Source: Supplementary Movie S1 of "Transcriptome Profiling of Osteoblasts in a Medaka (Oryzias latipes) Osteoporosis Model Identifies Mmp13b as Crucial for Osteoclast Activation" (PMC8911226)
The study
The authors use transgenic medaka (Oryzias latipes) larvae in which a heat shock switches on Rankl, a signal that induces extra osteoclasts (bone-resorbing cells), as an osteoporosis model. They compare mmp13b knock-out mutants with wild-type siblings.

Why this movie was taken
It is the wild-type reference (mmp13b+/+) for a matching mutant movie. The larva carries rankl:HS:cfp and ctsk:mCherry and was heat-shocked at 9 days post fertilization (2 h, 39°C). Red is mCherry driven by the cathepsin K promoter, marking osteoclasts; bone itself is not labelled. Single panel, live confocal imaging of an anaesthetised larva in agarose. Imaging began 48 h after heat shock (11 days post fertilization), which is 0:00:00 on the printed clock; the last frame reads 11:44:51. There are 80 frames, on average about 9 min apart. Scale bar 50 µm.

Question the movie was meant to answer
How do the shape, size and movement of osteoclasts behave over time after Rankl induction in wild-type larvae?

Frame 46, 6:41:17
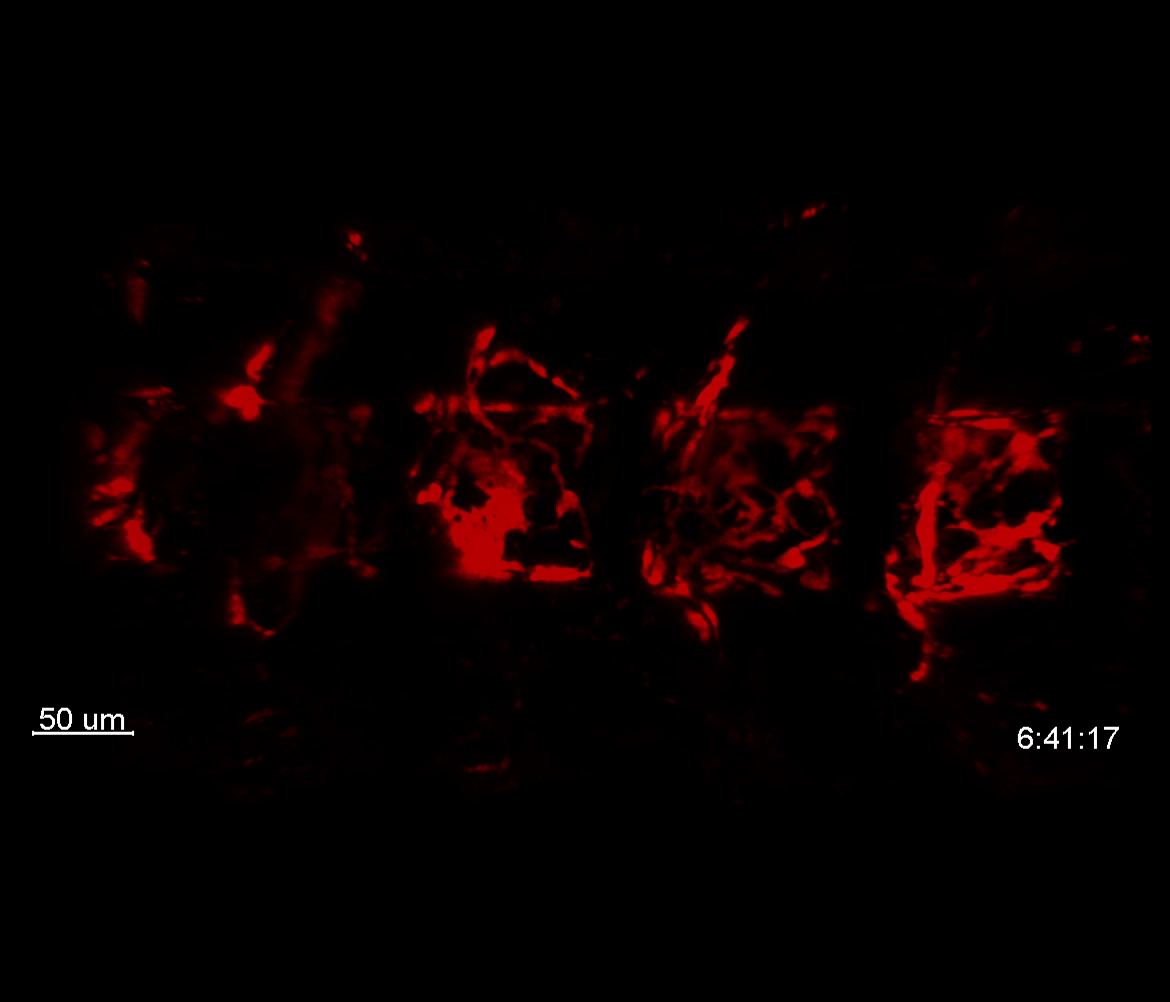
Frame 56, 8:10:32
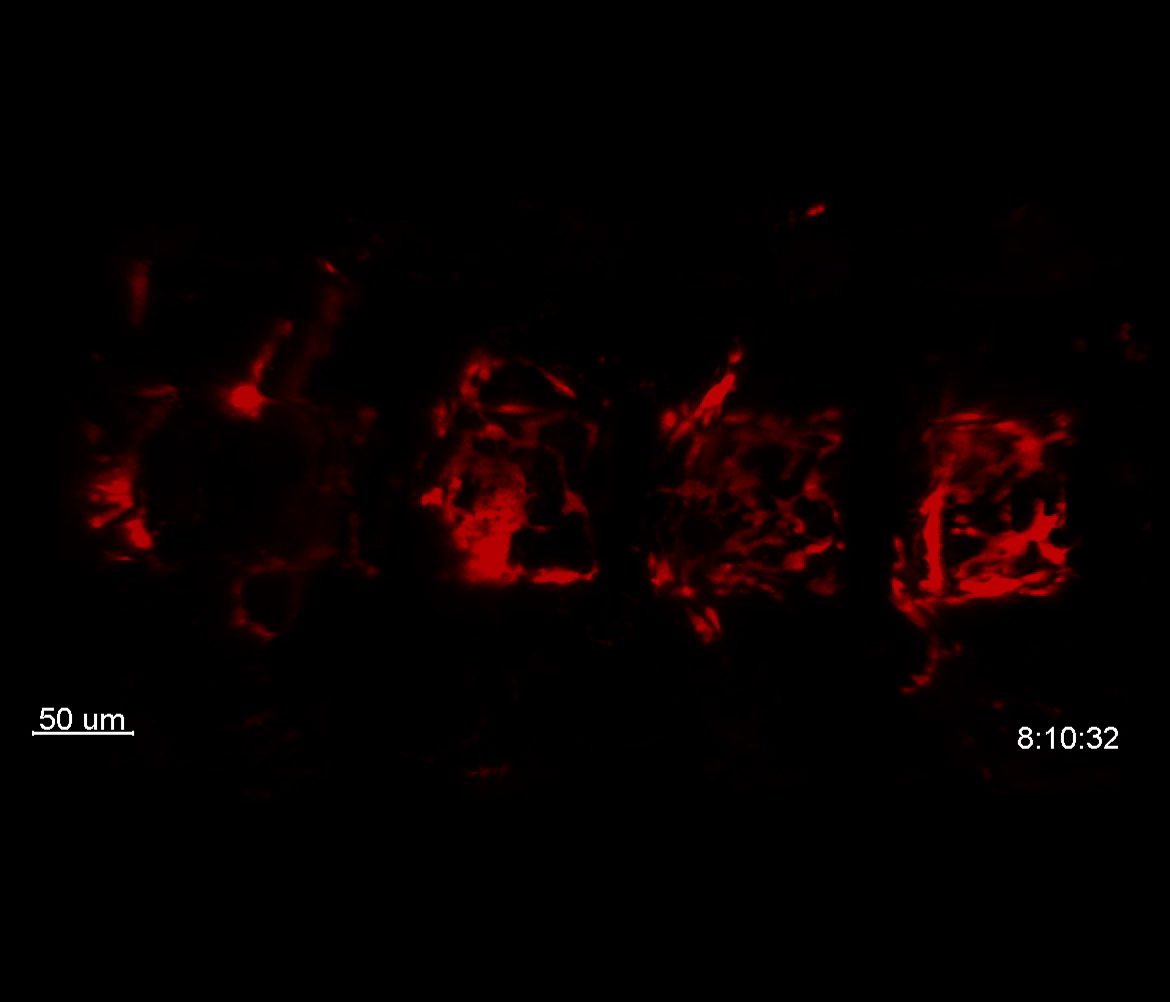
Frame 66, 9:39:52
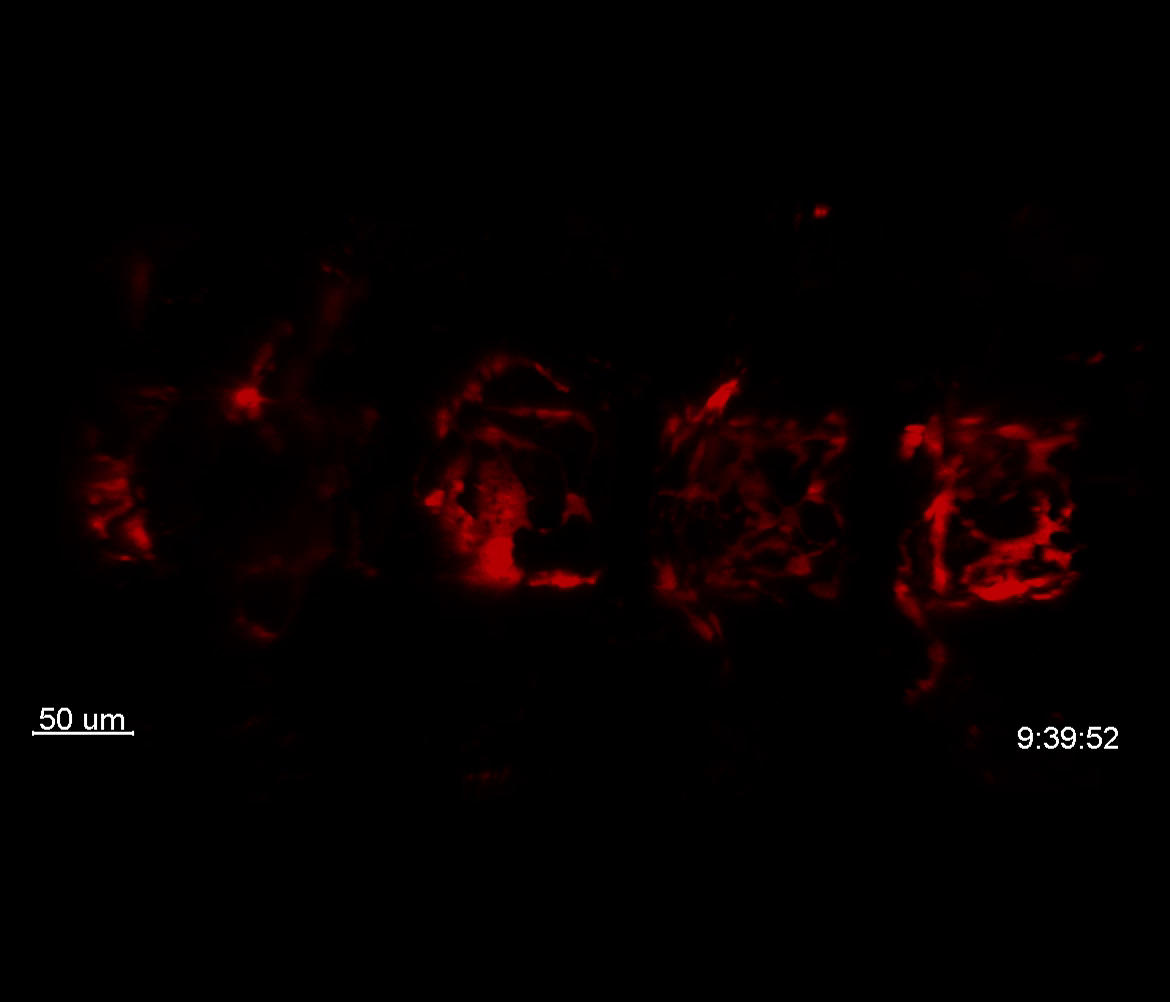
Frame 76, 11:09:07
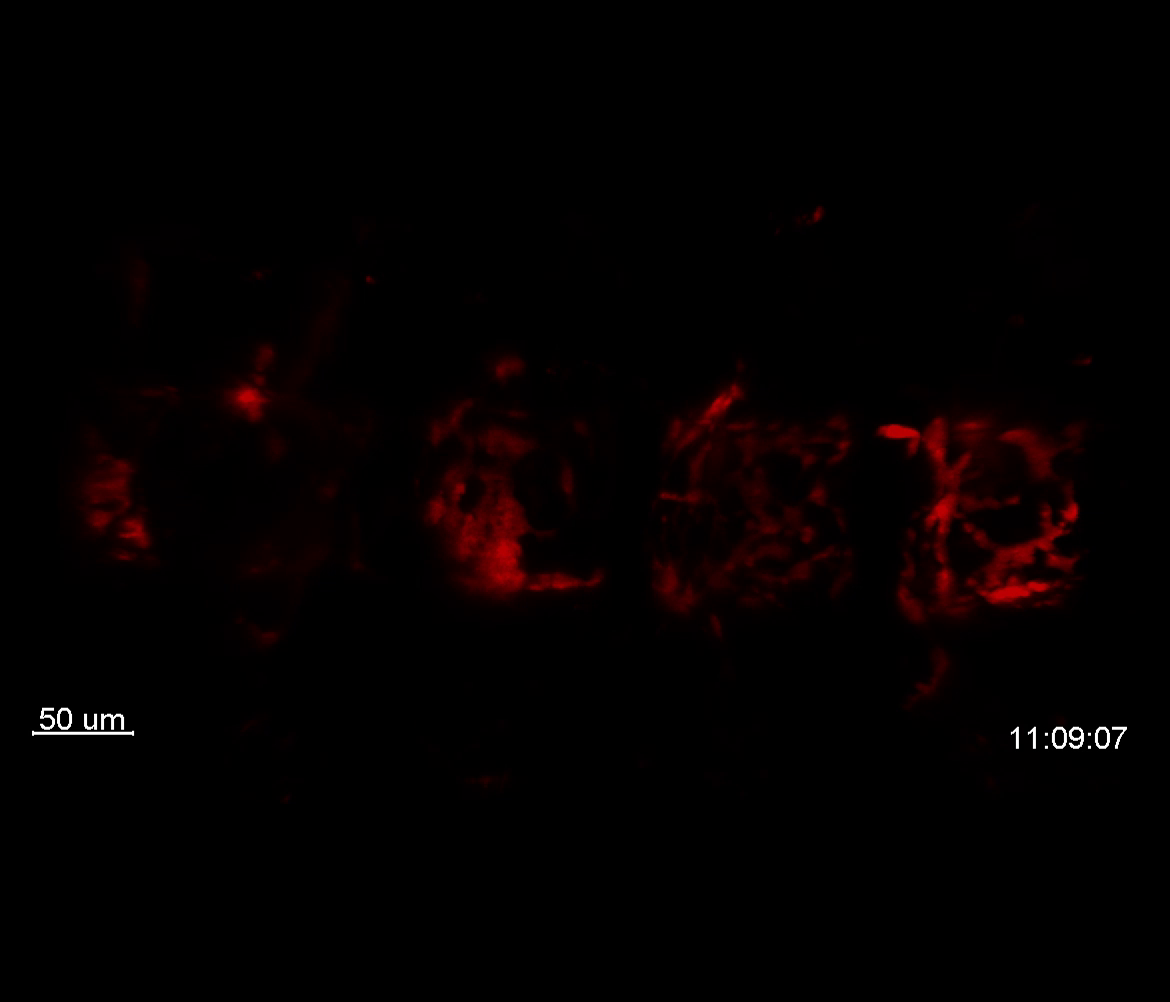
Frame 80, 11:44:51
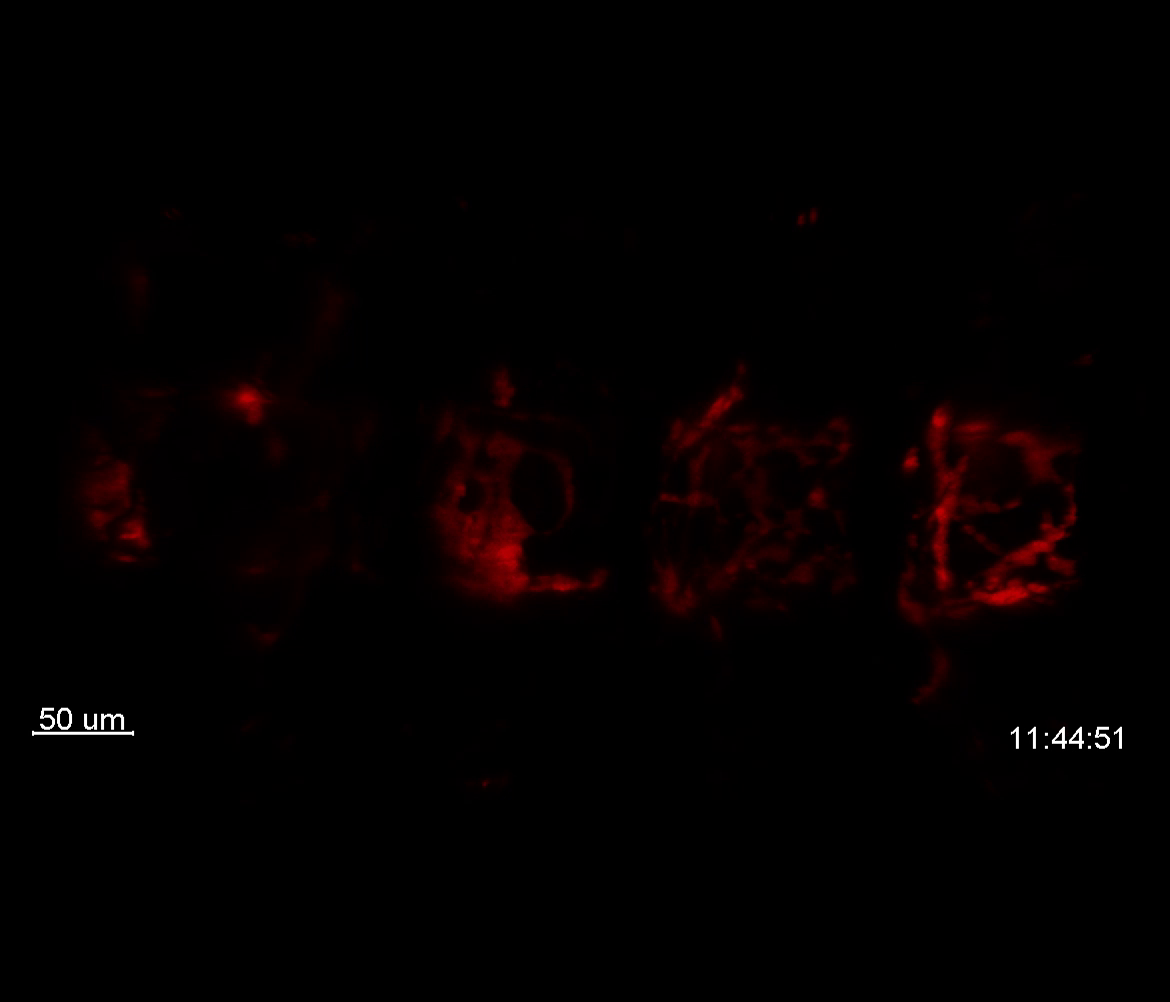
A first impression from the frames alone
The excursion cell appears suddenly and is brighter than its faded neighbours, so it is probably a newcomer rather than a piece of the upright column. In frame 64 only faint signal lies at this corner. By frame 66 there is a compact bright body, and in frames 68-76 it is about the brightest object in the field, while the column beside it and every other vertebra have dimmed. If the general dimming is mainly bleaching, a fragment of the long-exposed column should be as faded as the column. The contrast fits a cell entering from outside the illuminated volume, or one that has just switched on ctsk:mCherry. It also fits a thin process contracting into a compact body and so concentrating its reporter. The notes used independent movement to argue for a separate cell; brightness is a second, independent argument. The body is small and dim again by frame 80, which also suggests movement in depth.

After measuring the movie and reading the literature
Bright osteoclast body pops up, returns and shrinks
In one event in one wild-type larva, a bright bone-resorbing cell, or a lobe of one, appears beside a vertebra within about 18 minutes, stretches to the edge of the next vertebra and back, then shrinks; its brightness cannot show whether it is a newcomer because the display is at its ceiling.

An osteoclast that has settled on bone should be slow. Late in this wild-type movie one bright body is not. The first reader saw it appear at the dorsal corner of the most heavily covered vertebra and argued from brightness that it was a newcomer. Everything below rests on one event in one larva, and the tests that would settle its origin, raw z-stacks and unclipped intensities, cannot be run on this file.

The appearance is real. The corner is at flat background to frame 63 and holds a bright body two intervals, about 18 minutes, later. Its first dim trace has the outline of the bright body one frame on (r=0.95). Field signal falls smoothly and drift is small, so this is not a splice. With gain raised eightfold, no bright track leads to the site.

The brightness argument does not hold. The body peaks at the display ceiling, but so does the column in 21 of 21 late frames; only the column's average falls. A clipped projection cannot tell an unbleached cell from a thicker or more compact one. Nor are the two independent: the lower column loses signal in frames 64-67 as the gap gains it. I do not favour transfer, because the largest loss follows the body's appearance and lies some 50 um away, but it stays a live rival.

Next the body stretches to 25 um, shortens, and stretches to 28 um until its tip meets the next vertebra's signal in projection. By frame 77 its centroid is back within a pixel of where it arose. A dim spot stays near the entry site meanwhile. Going out and coming back suggests a lobe or cell emerging from a hidden place at the corner, which keeps part of the reader's claim, entry from outside the visible volume. Against a simple reversal, it then slides 12 um ventrally, shrinks rather than dims, and no longer matches its first outline. Its median speed is 6.5 nm/s, with one step of 26; the paper's late average is about 2.

The out-and-back excursion does not repeat in the mutant movie (0 of 1). There, one body in a gap travels to the next vertebra after a lobe had protruded from a cluster.

The paper pools shape and speed and, in the passages read, does not mention the event. A supplementary still shows a process bridging a gap; four supplementary images remain unopened. In the same model macrophages were reported to avoid discs, and mouse osteoclasts retract processes and fission. This is one example of known osteoclast dynamics in an unusual place; its cause is untested.

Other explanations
1) Material from the same vertebra's column or corner lobe (compaction, flow or fission), about 28%. For: the lower column loses about 85 thousand units in frames 64-67 as the gap gains about 62; the body touches the corner lobe, joined to the column by a dim neck (51-80). During frames 77-80, as the body shrinks, the column stays near 260 thousand while vertebra 3 falls 7%, a small relative rise. Against: the largest column loss is at 65-66, after the body is well visible, and that patch is about 50 um away; clipping makes the budget invalid as a mass balance.
2) A newcomer recruited from well outside, about 14%. For: late macrophage recruitment is reported in this model; its exit differs from its entry. Against: no entry path; it comes back to the corner; late recruits in that paper stayed undifferentiated, so they should lack ctsk signal.
3) Switch-on of ctsk:mCherry in place, about 1%. Against: too quick for mCherry synthesis and maturation (established knowledge).
4) Stage or focus jump or splice, about 2%. Against: whole-field signal falls smoothly; drift is small.

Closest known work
Nearest, PMC7657398 (opened at passages): same medaka model; recruited macrophages reach vertebral bodies but not discs, become ctsk-positive at 30-64 h after heat shock and lose motility; late recruits stay undifferentiated and motile. Left as new: one ctsk-positive body going into a disc gap and back, at 57-59 h.
PMC7938889 (opened at passages): mouse intravital imaging; RANKL-stimulated osteoclasts retract processes, fission into motile daughters and fuse again. Same: process and fragment motility. Differs: mouse, no vertebral disc gap.
PMC4770141 (opened, but the search returned only its introduction): medaka live imaging; not informative.
PMC8911226 Image4.TIF: static gap-bridging process, the closest image; what is left over it is the time course only.

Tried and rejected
Brightness ratio of body to column as a bleach clock: rejected, both reach the display ceiling. Mass balance from column to body: timing suggestive but invalid with clipped pixels and projection. Dorsal specks as an entry path: they stay dim and separate. De-novo counts as a test of rarity: the detector finds this event but is swamped by a field jump and by moving cells in the mutant. Watershed outline at frame 74 leaked into the next vertebra; the fixed-threshold component was used. My first draft's comparison of the fastest step with the paper's average is withdrawn: the median step is 6.5 nm/s, and a shape-changing centroid in projection is not the paper's 3D object speed.

